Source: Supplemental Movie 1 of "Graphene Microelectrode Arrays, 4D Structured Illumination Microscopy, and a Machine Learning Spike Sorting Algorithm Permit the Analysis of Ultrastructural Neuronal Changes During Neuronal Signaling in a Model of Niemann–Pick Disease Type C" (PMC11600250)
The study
The authors grow primary hippocampal neurons from 2-day-old rats on transparent graphene microelectrode arrays, and combine electrical recording, calcium imaging and structured illumination microscopy (SIM). Other parts of the study use U18666A, an inhibitor of intracellular cholesterol transport that mimics Niemann-Pick disease type C; no treatment is stated for this movie.

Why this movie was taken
To follow the shape and calcium signal of one representative live neuronal structure in 3D over time. The neurons express the calcium sensor GCaMP7b (shown in grey, brighter when calcium rises), delivered by virus on day 4 in culture and imaged on day 27. Sectioning SIM, 488 nm excitation, 60x lens: 20 time points of 15 sections each over 40 s (about 2 s per time point). Single panel: a projection view of the reconstructed stack in a viewer window. The number at the lower right appears to be the time-point index, not seconds; it reads 13 in both the first and last frames, so playback probably starts mid-series and loops. No scale bar in the frames.

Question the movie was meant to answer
How do the calcium signal and the shape of fine neuronal structures behave over tens of seconds, and are the two related?

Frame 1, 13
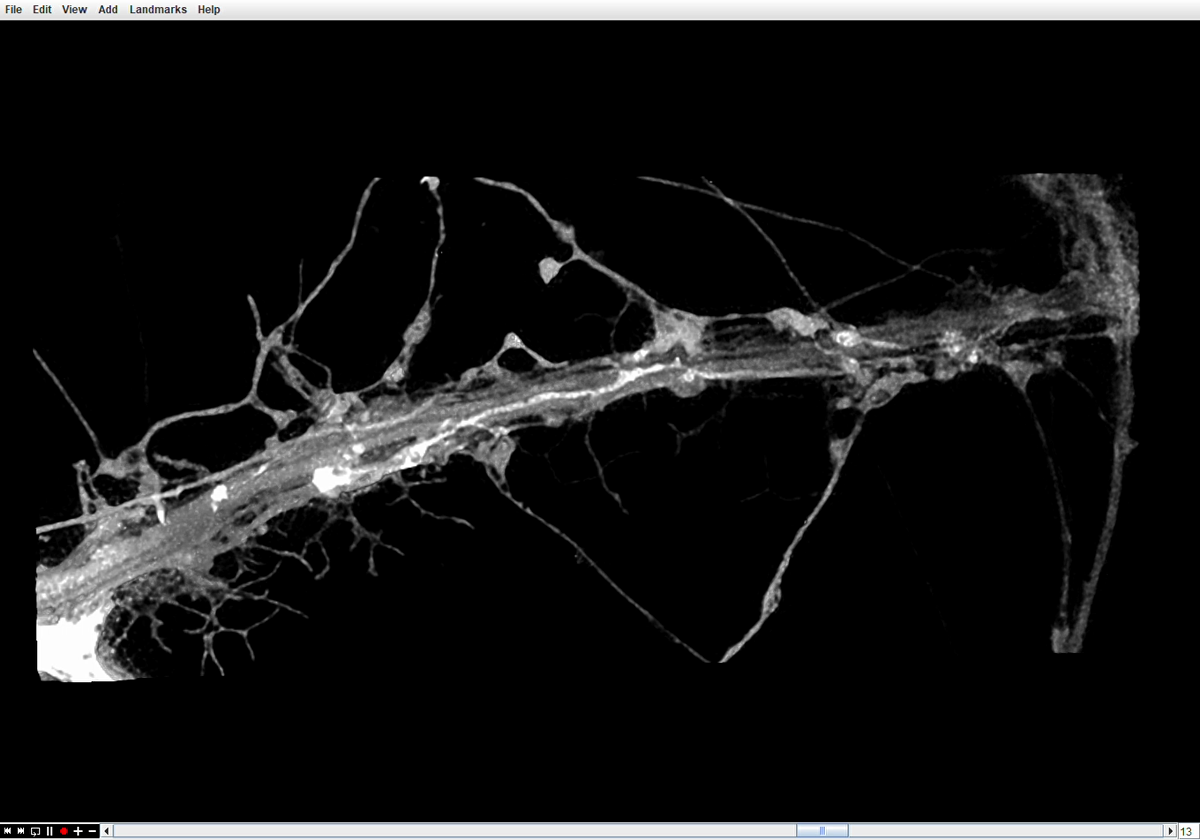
This is a mature hippocampal network at day 27, in which several neurites appear to run together as a thick bundle, with thin branches leaving it and crossing to other bundles. A saturated mass at one end is probably part of a cell body. Swellings along the side branches could be varicosities, which often hold mitochondria or vesicles, or branch points where the membrane spreads. Short, forked processes fringe the bundle near the presumed soma; they resemble filopodia or fine terminal branches, but shape alone cannot identify them as axonal or dendritic.

When neurons fire or receive synaptic input, calcium enters through voltage-gated channels and NMDA receptors, and pumps, exchangers, the ER and mitochondria then clear it. GCaMP7b reports that balance, and its high resting fluorescence also makes thin processes visible. Calcium can also act on actin regulators, so the experiment asks whether calcium changes and movement coincide. At about 2 s per volume, it can catch sustained rises but not individual spikes.

For now the processes look continuous, without widespread beading or fragmentation that would suggest degeneration. One strand and several compact spots outshine the rest of the bundle, but a single projection cannot separate high calcium from more sensor, trapped sensor aggregates or overlapping thickness.

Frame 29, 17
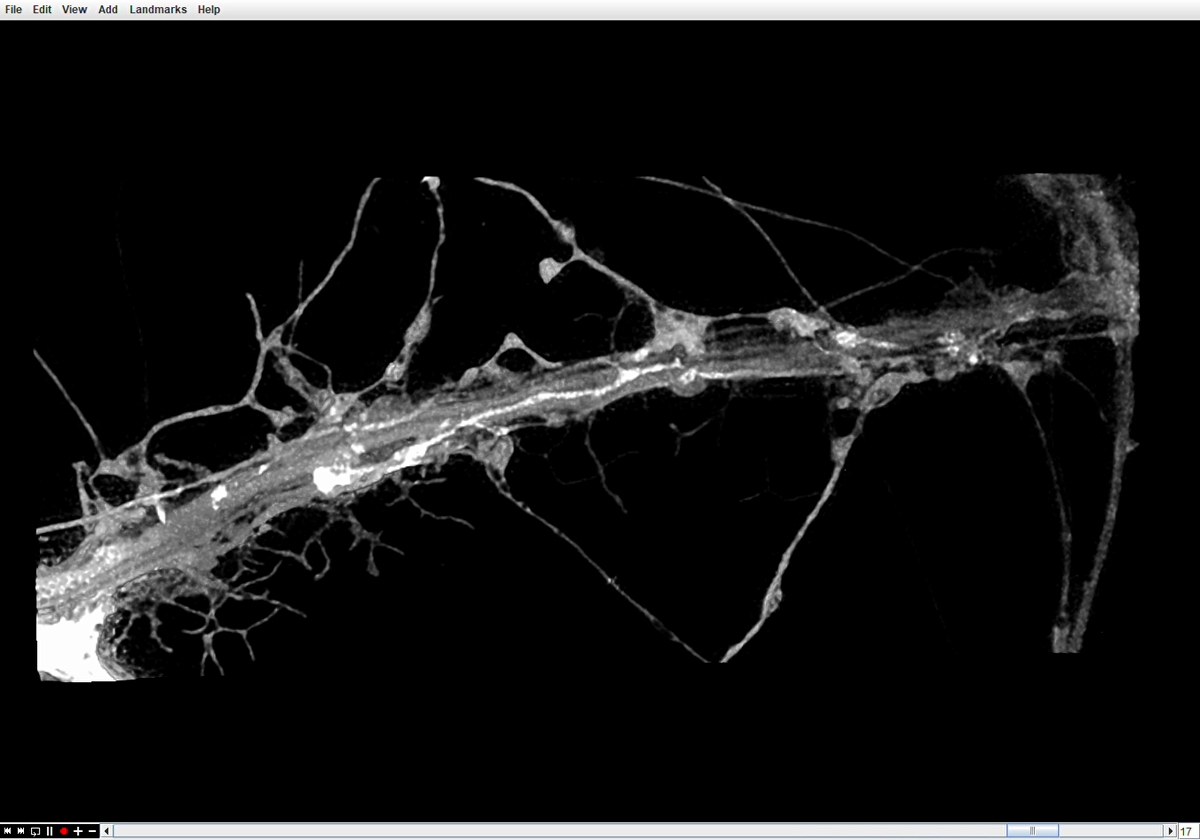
Over these four steps, about 8 s, something travels along the thin branch leaving the underside of the bundle while the rest of the network stays nearly quiet. A tiny swelling with specks beside it lingers a little over a third of the way along the visible branch from 13 to 16, then appears as a bright speck about halfway along at 17. It can be found in every volume. Sectioning SIM replicates objects that move between exposures (PMC10890859), so the flanking specks fit a moving object better than spines or a calcium spark. Motors carrying an organelle that distends the neurite, with pauses, is the likeliest cause; its identity is unknown.

No large GCaMP7b transient crosses the bundle. The shaft near the presumed soma and the lower strand end a few percent brighter and the soma slightly more saturated, so bleaching is not evident; only the smaller compact spot loses saturation.

The forked processes keep their tips, but a rounded knob enlarges on the triangular swelling where a looping side branch meets the bundle, and the veil-like sheet beside the soma draws back from one gap. Actin-driven membrane movement could do both.

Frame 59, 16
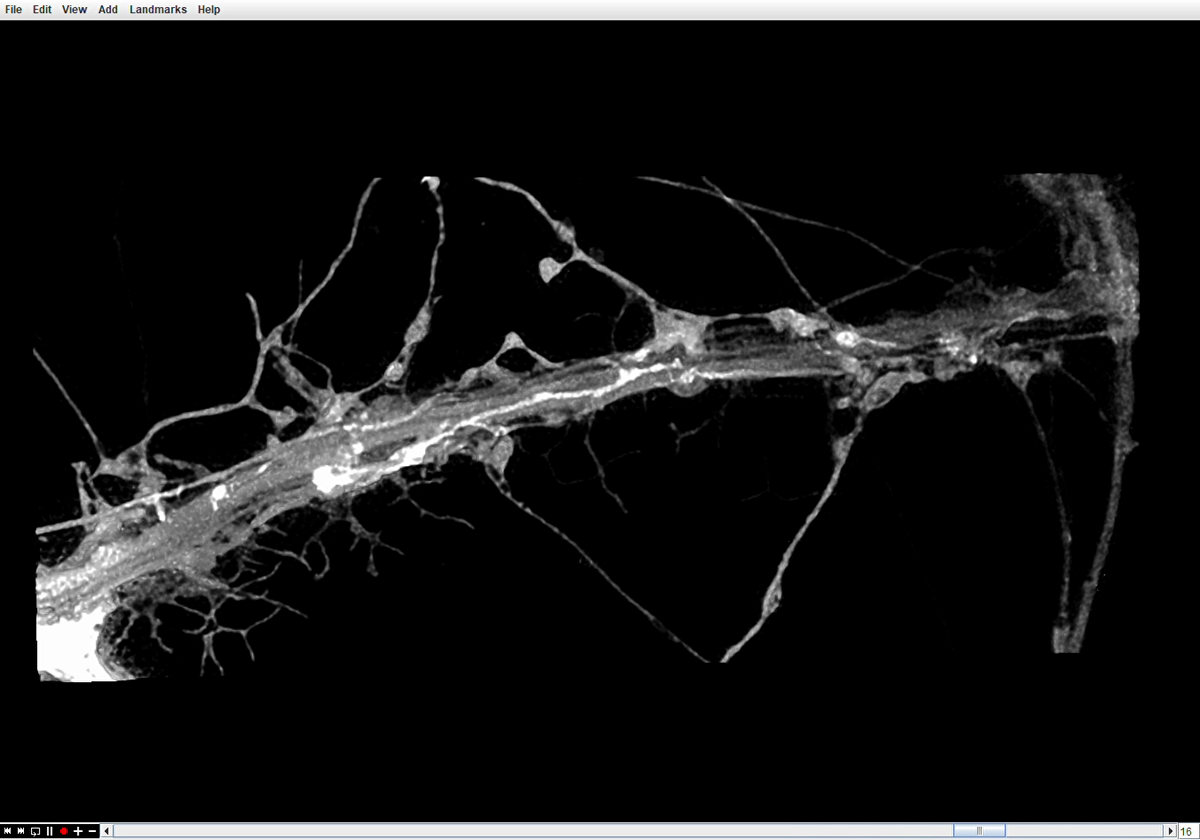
The moving object on the thin lower branch continues outward to the last seconds of the recording. The clock rises to 19 and then steps back to 16, so playback has reversed and anything that "returns" is a replay. In real time the object is nearest the bundle at 16, farther out at 17 and farther again at 18, and at 19 lies slightly back or pauses. The forward run with hesitation supports motor-driven cargo on microtubules; a local calcium rise would not be expected to shift stepwise along one neurite.

No GCaMP7b transient travels along the bundle or into its branches; the shaft and lower strand vary by only about 2% from 16 to 19, so firing here was too weak or brief for this sampling. The bright strand and spots stay bright, pointing to sensor content, aggregates or thickness, though sustained high calcium is still possible.

The forked processes keep their tips, yet one of their branch points widens at 18 and 19. Membrane or cytoplasm is therefore shifting locally within seconds, without a matching calcium event in the bundle.

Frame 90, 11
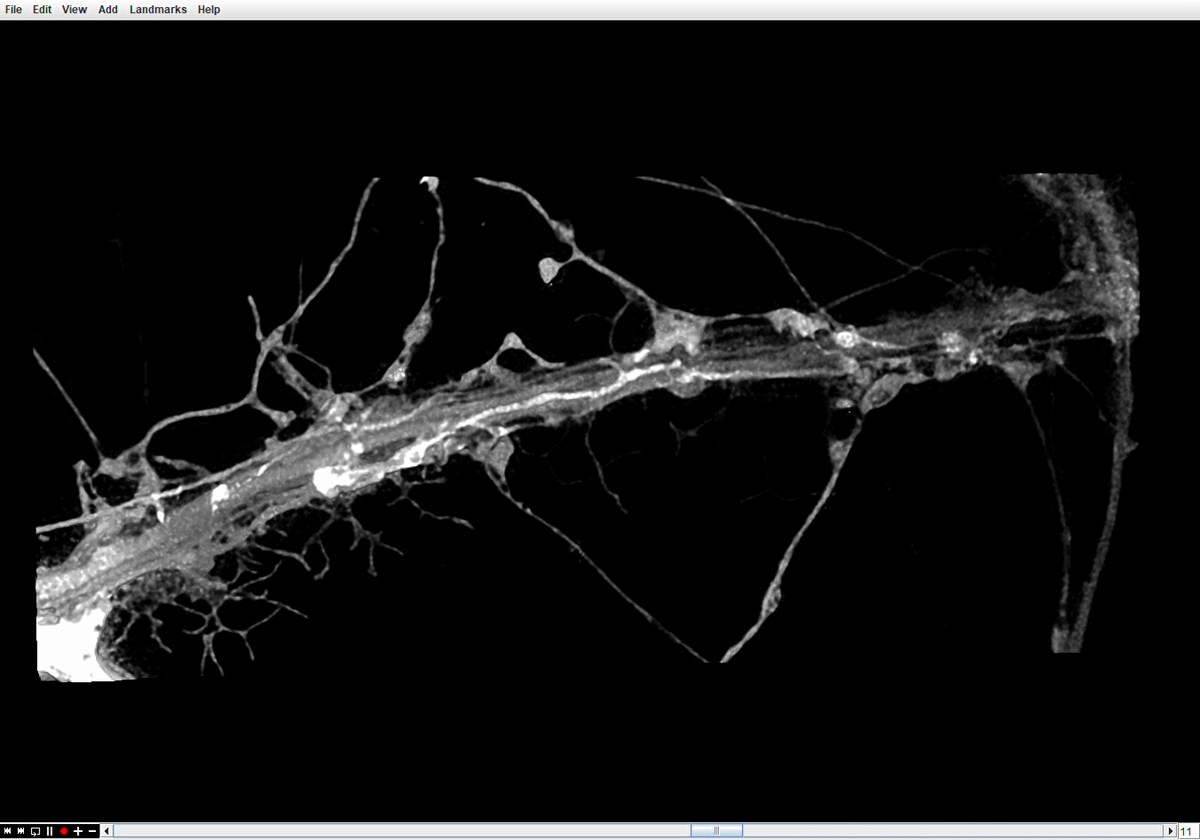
The moving object on the thin lower branch creeps outward and pauses during these earlier seconds. Playback is still running backward, so in real time 11 comes first: the object advances from 11 to 12, hardly moves to 13, reaches a little farther at 14, and has gained almost nothing more by 16. Such stop-and-go movement is typical of organelles on microtubules in other hippocampal axons (PMC4865487), though whether this branch is an axon is not known.

The bundle shows no large calcium transient over the 16 s now covered (11 to 19). GCaMP7b in the shaft near the presumed soma stays within a few percent, and finer and more distant processes are somewhat dimmer at 11 than at 16, so neither bleaching nor decay from a bright transient is evident. Slight calcium elevation or axial drift could explain that slow brightening.

The forked processes keep their tips. The knob on the triangular side-branch swelling, however, is smaller at 11 than at 16, and the veil-like sheet beside the soma covers a gap that has largely opened by 16. Membrane is thus remodelling over about 10 s while bulk calcium changes little.

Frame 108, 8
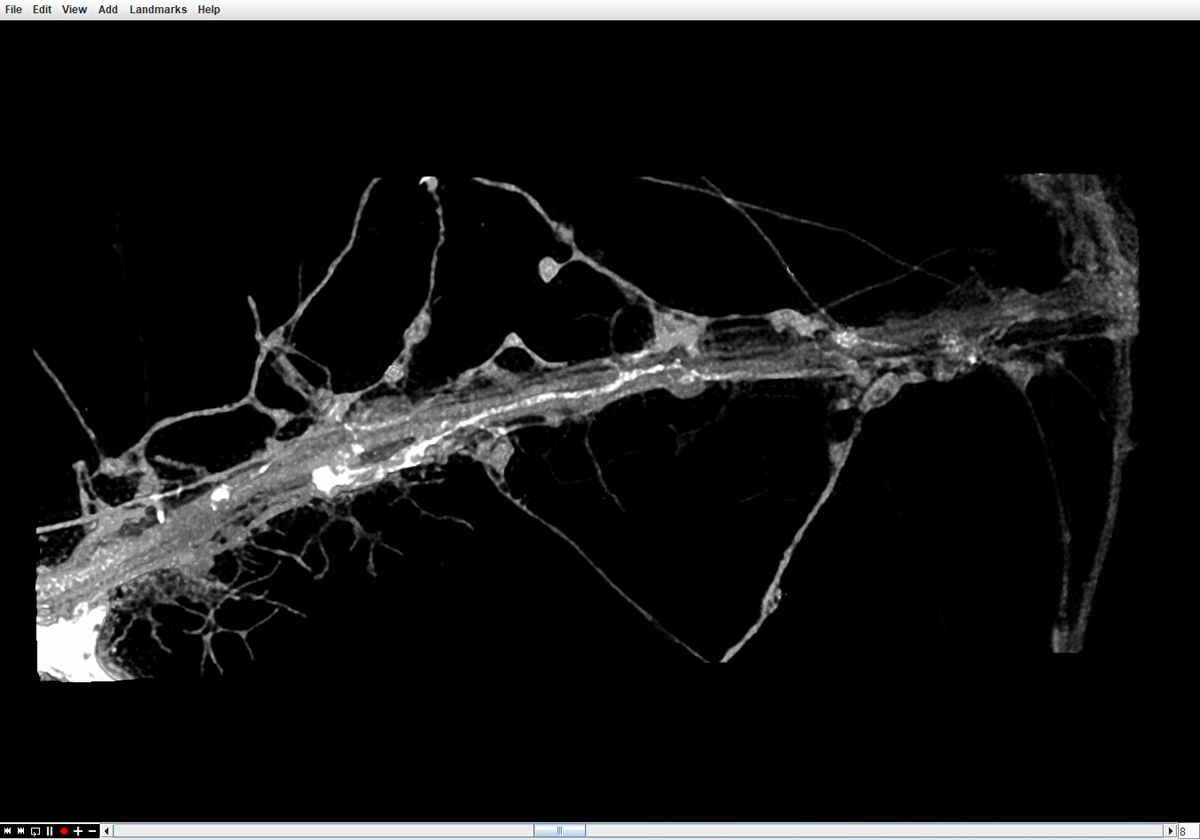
The object on the thin lower branch makes a sustained outward run in these seconds. Playback is backward, so in real time 8 comes first: the object sits at the branch's base at 8 and moves farther out at 9, 10 and 11, covering about a quarter of the visible branch in 6 s, with successively shorter steps. Motor-driven transport of an organelle would move this way; the specks beside the branch fit motion replicas.

No calcium decline follows in the shaft near the presumed soma: its GCaMP7b signal is a few percent higher at 10 and 11 than at 8 and 9. The far bundle and its bright spots also brighten by 10 to 15%, while the fine forked processes dim by a similar amount. Neighbouring neurites could handle calcium separately, but unconnected thin processes dim together, so a shift in focal plane is at least as likely.

The forked processes keep their tips and layout. A small knob becomes visible on the triangular side-branch swelling around 10, and a rounded bud at the bundle's lower edge strengthens. These resemble spine-like or filopodial outgrowth, although neither is identified by a marker.

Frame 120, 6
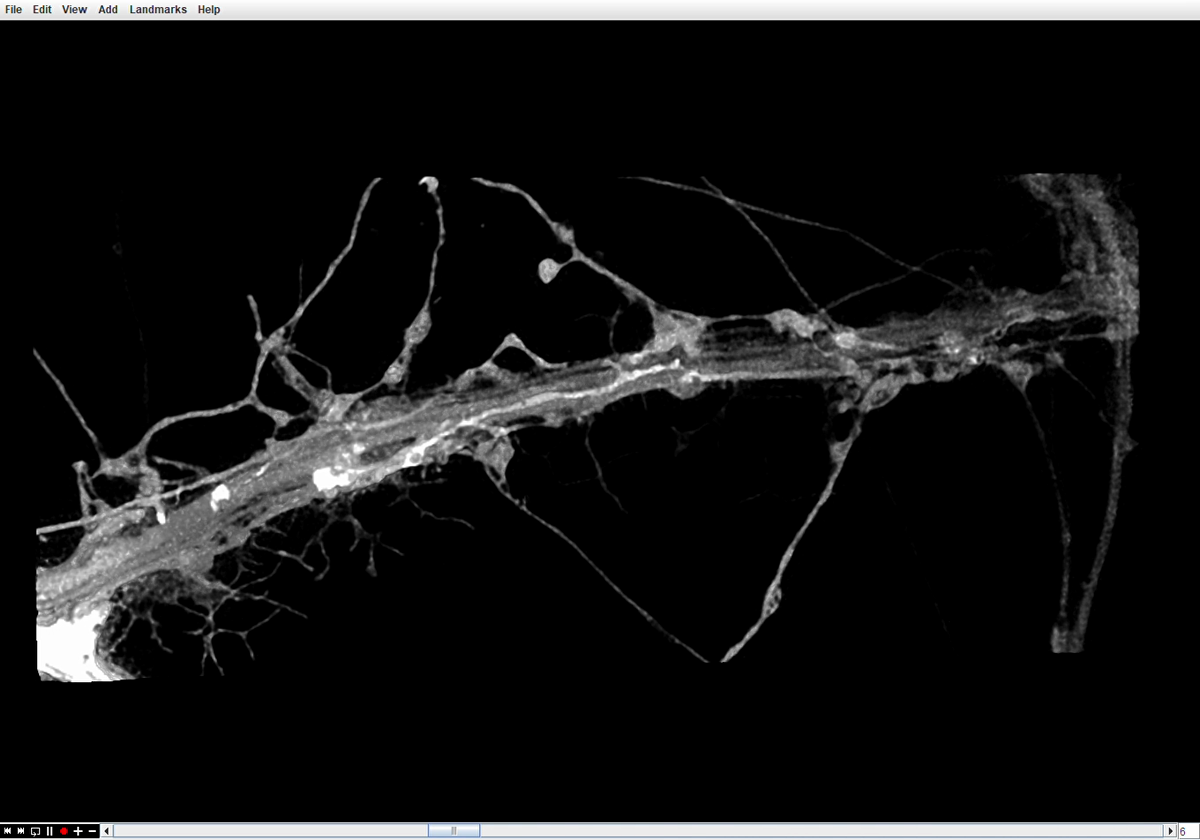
The bundle and the fine processes beside it take a small step up in GCaMP7b brightness. Playback still runs backward, so in real time 6 comes first: the shaft near the presumed soma, the bright strand and spots farther along are about 5% brighter at 7 than at 6, and the forked processes about 20% brighter. The shaft then holds near that level at 8 and does not return to its level at 6 by 11, so this is a step and not a completed rise and fall. Weak synchronous input opening calcium channels across several neurites would fit.

The larger change in the thinnest processes, the little-changed looping side branch and the loss of saturation in the smaller compact spot also fit a focus or reconstruction shift. Calcium therefore remains only a possible cause.

The object on the thin lower branch stays near its base through all three volumes, flanked by replica specks, so cargo there jitters or is held without net travel. The forked processes keep their tips through the step, giving no sign that it drives branch remodelling within seconds; the veil-like sheet near the soma spreads slightly across a gap.

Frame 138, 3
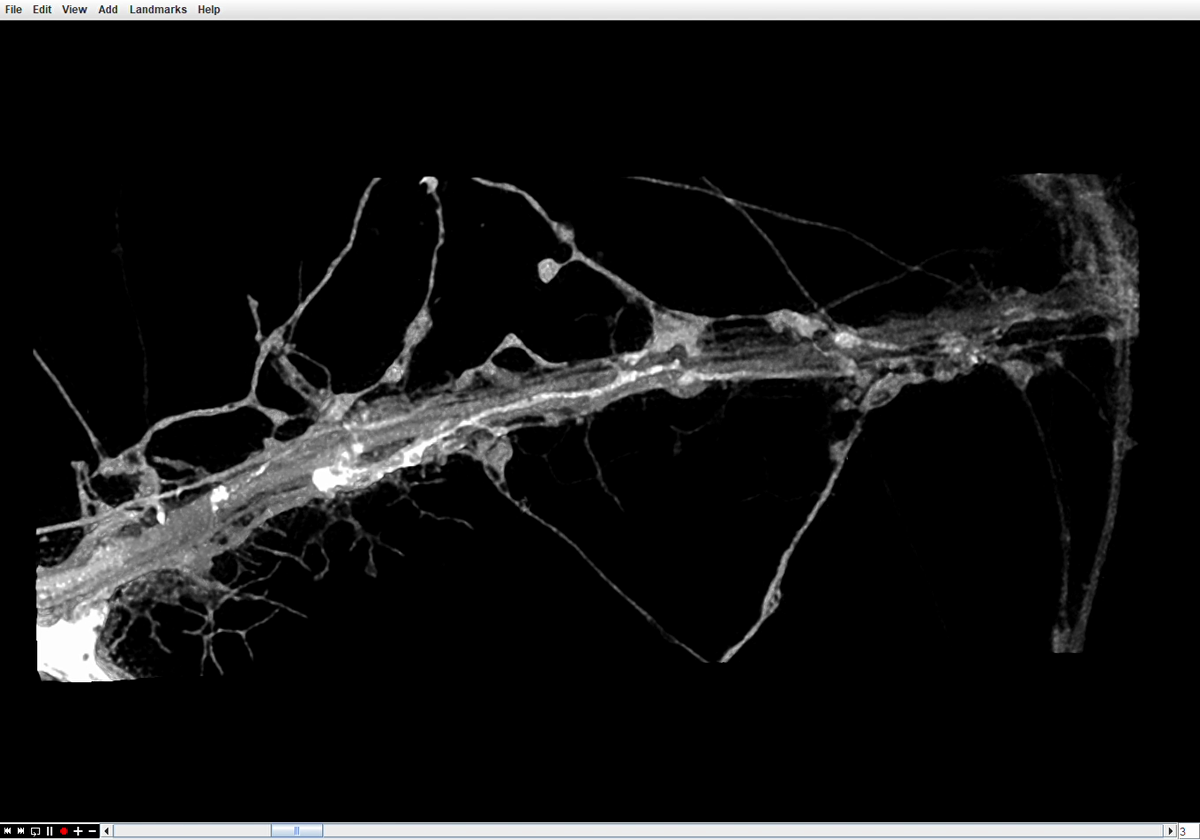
The object on the thin lower branch appears to make a short excursion outward and back. Playback still runs backward, so in real time 3 comes first: replica specks mark it at the branch's base at 3, farther out at 4 and 5, and at the base again at 6. Organelles that switch between outward and inward motors behave this way, although two different objects could give the same positions.

GCaMP7b falls across most of the network between 3 and 4 and then changes little to 6. The shaft near the presumed soma and the lower strand drop by about 4%, the looping side branch by about 8% and the forked processes by about 11%. Calcium clearance after synchronous weak activity could do this, but a single 2 s step shared by unrelated processes could equally come from illumination, focus or reconstruction. It makes the later step up from 6 look like recovery from a trough.

The smaller compact spot becomes fuller as the neurites dim, perhaps a sensor-rich organelle or a change of plane. The forked processes keep their tips; a shared brightness change again has no matching change in branching.

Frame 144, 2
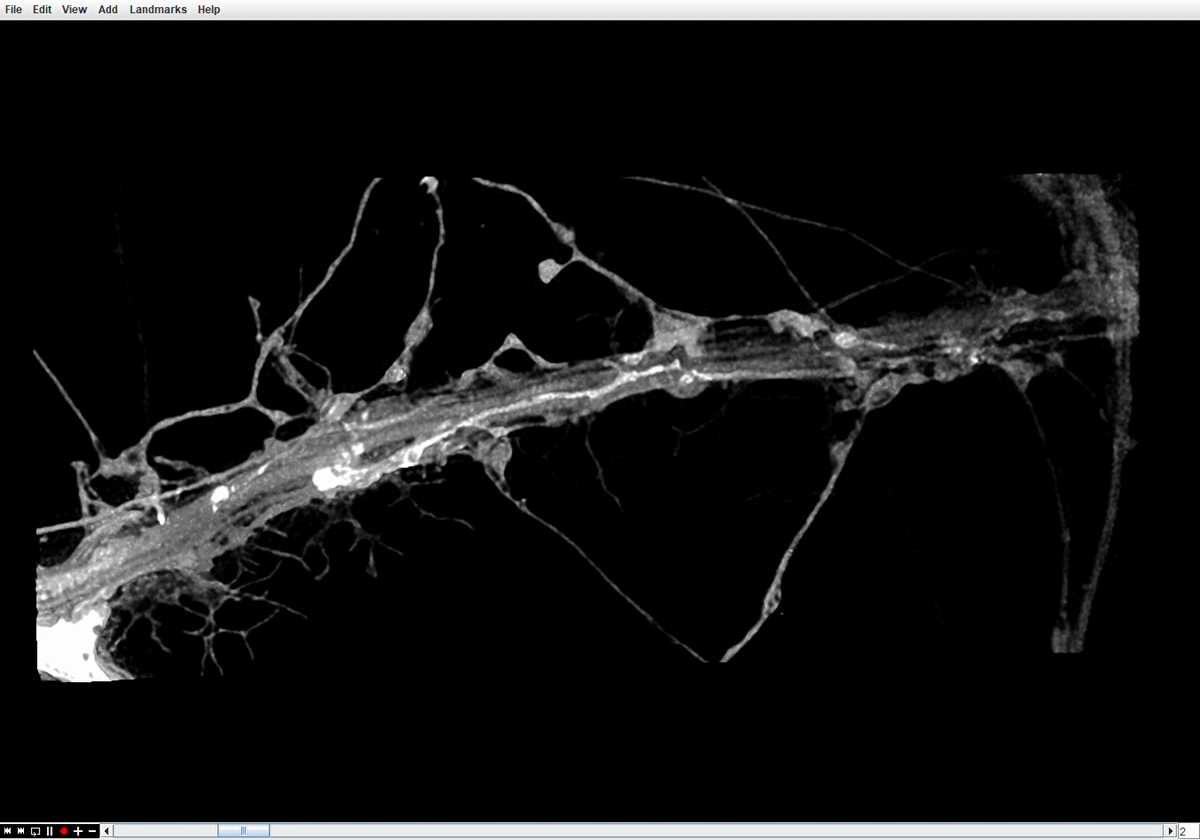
Most of the visible network brightens slightly in one step early in the recording, so the rise is not confined to the strand on the bundle's lower edge. Playback still runs backward, so in real time 2 comes first: from 2 to 3 the lower strand and much of the shaft gain roughly 2 to 4%, and the fine forked processes gain more. Weak synchronous calcium entry could do this, but so many unrelated processes changing together in one 2 s step makes a focus, illumination or reconstruction shift at least as likely.

With less saturation at 2, a dark-centred ring stands out within the strand, with another in a swelling beneath it. They could be organelles or vacuoles that exclude the cytosolic sensor, visible now because the glare is lower, rather than newly formed.

The object on the thin lower branch sits near its base at both time points, flanked by replica specks, so it jitters there without net travel. The forked processes keep their branches and tips, so no change in branching accompanies the brightening.

